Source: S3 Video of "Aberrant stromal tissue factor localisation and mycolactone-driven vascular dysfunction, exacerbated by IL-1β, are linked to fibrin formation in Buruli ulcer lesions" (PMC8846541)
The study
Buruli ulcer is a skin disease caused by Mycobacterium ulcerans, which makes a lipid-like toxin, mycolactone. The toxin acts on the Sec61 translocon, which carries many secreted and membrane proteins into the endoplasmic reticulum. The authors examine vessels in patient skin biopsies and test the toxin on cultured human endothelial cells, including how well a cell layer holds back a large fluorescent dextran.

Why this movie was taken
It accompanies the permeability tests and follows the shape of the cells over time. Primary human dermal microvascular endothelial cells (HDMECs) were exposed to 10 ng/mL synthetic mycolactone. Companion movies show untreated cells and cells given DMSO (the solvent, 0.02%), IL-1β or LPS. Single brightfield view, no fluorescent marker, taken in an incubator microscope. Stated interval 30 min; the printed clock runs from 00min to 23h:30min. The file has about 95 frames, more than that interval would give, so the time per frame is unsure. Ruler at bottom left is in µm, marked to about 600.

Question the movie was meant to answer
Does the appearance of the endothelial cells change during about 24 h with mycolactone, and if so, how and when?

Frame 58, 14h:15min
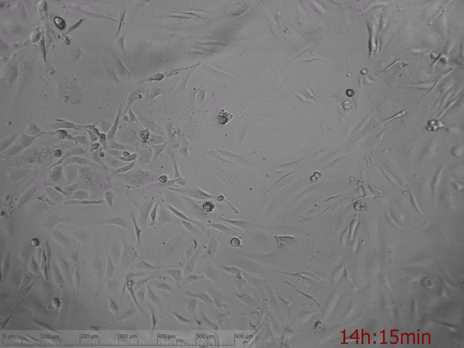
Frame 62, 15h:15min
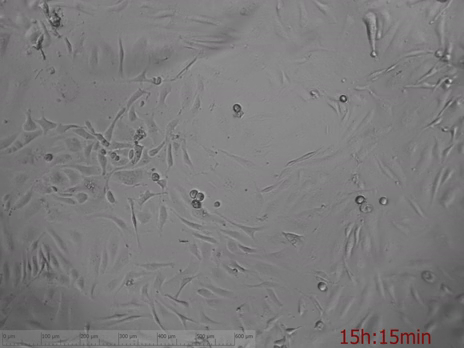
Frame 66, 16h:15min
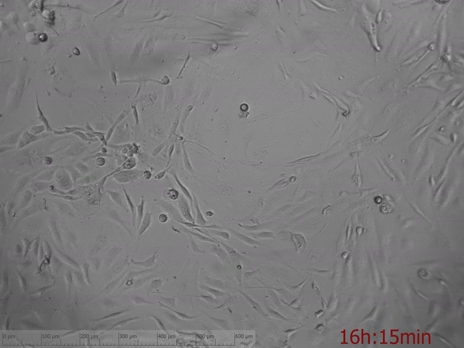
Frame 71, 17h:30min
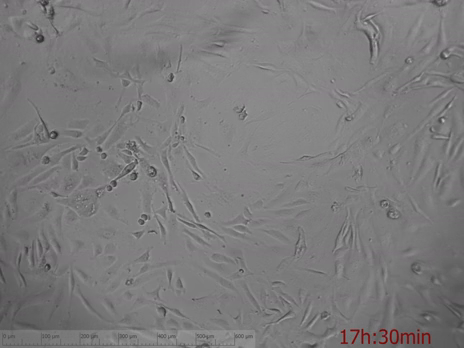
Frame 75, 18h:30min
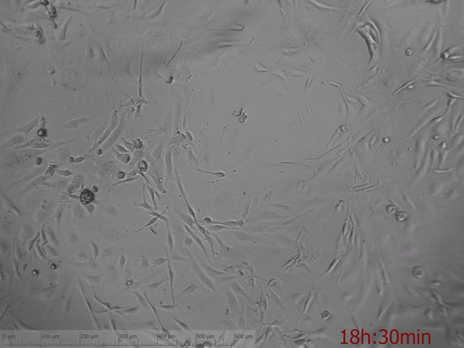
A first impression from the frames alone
A broad cell looks granular and vesicle-filled for about 3 h before it collapses within one interval. Seen: a broad, flat cell near the later dark ball is already finely granular at about 14 h to 14h:45min. It carries distinct bright vesicle-like spots from about 15h:15min to 17h:30min and is a dark, blebbed mass by 18 h. The notes call it granular but treat the collapse as abrupt. Inference: the fast contraction may end a longer internal failure, such as vacuoles from ER stress, autophagy or blocked membrane traffic. If so, granularity would predict which spread cells die. Sec61 blockade is known to cause a stress response, but brightfield cannot identify the vesicles. This is one clear case, and other granular cells survive longer.

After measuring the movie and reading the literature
Vesicle-filled cell collapses; vesicles not toxin-specific
One broad blood-vessel cell filled with bright vesicles for about three hours and then collapsed within 15 minutes, but two cells in wells without the toxin filled with similar vesicles, and one vesicle-bearing neighbour in the toxin well was still spread hours later.

The prediction that vesicles foretell collapse was not tested blind, and the cells followed do not support a toxin-specific version of it.

The sequence itself is real in one cell. At 14h:00 it is finely granular; bright beads appear at 14h:15-14h:30 and are scattered through its sheet by 16h:00-17h:30; at 17h:45 a dark lobed mass stands in its place. Bead counts rise from 1 to about 10, with steady drift and focus. The collapse took one 15-minute interval on the printed clock. The beads fade at one frame, so continuity is likely but not proved, and a tethered elongated cell vanishes in the same interval, so the mass may hold more than one cell.

I followed four clearly beaded cells. Two were in wells without toxin, one untreated and one solvent. Of the two in the toxin movie, one collapsed abruptly and the neighbour was still spread about 2.5-4 h after beading. Of two broad-sheet collapses followed in that movie, one had bright filling beforehand; the other, at about 10 h, did not by eye, although the automatic count there overlaps the target's (5-8 against 4-10), so that contrast is weak. Against a purely incidental reading, three of the four beaded cells ended collapsed or as remnants. In the solvent cell, rounding came before dense beading. An abrupt dark mass beside a granular cell in the LPS movie was not tracked to its source.

What is seen, then, is bead filling in occasional cells, with or without toxin, sometimes before loss of the cell. Whether it is harmless vacuole or debris build-up, or a general sign of a failing cell, these movies do not settle. Mycolactone does raise autophagosome markers in these cells and later impairs lysosomes, but nothing here identifies the beads.

A separate matter: the video labelled IL-1β is the same recording as the mycolactone video. By eye Fig 5D's mycolactone panel matches this movie's last frame, so S4 is probably a misplaced copy, and no IL-1β comparison is available.

The source paper reports elongation and no vesicle sequence in the passages read. The nearest paper opened, PMC11801798, reports elongation, rounding and detachment. A decisive test would score every broad cell blind in toxin and solvent wells with lysosome, LC3 and caspase markers.

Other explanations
A. General vacuolation of failing cells, with or without toxin, about 40%. For: 3 of 4 beaded cells ended degraded. Against: the neighbour stayed spread for hours; the S2 cell rounded at frames 54-57 before its dense beading at 60-67, so the order differs.
B. Toxin-specific Sec61, autophagy or lysosome failure that predicts collapse (first reader's idea), about 8%. For: mycolactone raises LC3 puncta in HDMEC at 8 h (PMC9037441); sustained exposure blocks late autophagy (PMC13468756). Against: 2 of 4 beaded cells had no toxin. No marker test.
C. Mechanical release: tethered cell and sheet detach together, beads incidental, about 10%. For: both vanish in the same interval. Against: blebbed, changing mass in frames 72-74 suggests active contraction or death, though it could follow detachment.
D. Focus, drift or splice artefact: under 2%.
E. Beads belong to an overlapping cell: possible for frames 58-63, unlikely for 65-71, where they fill the outlined sheet.

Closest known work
Nearest opened: PMC11801798, same cells, toxin and microscope. Elongation, about 10% rounded cells at 24 h that can reattach, later detachment; endothelial swelling and vacuolation in electron microscopy of tissue. Left as new: only the timed brightfield sequence in one cell.
PMC8846541 (source, opened): same movie; elongation only.
PMC9037441 (opened): LC3 and WIPI2 puncta rise in HDMEC at 4-8 h; fixed fluorescence; autophagy described as protective.
PMC13468756 (opened): later autophagy block and lysosome failure; no brightfield fate tracking in the passages read.
PMC5852046 (search abstract only; reading refused at the call limit): stress response drives cytotoxicity.
PMC7862314, PMC9267113 (search abstracts only): vacuolation with cell death under other drugs.

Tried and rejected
Spot count against random discs: target not an outlier; only the within-cell time course was used. The same detector does not cleanly separate the target from the bead-poor collapse at frame 40 (5-8 peaks). Automatic detection of sudden dark masses recovers the control jump but gives 74, 15, 65 and 31 events in S3, S1, S2 and S5, including divisions and floating cells, so not used as death counts. One S5 event (frame 62, about (279,143)) lies beside a granular cell and was not tracked. A granular flat cell near the target persists frames 52 to about 78-80, but its counts (0-6) are contaminated by neighbours, so it is not counted as beaded. S4 rejected as a control. Comparison cells were chosen by eye.

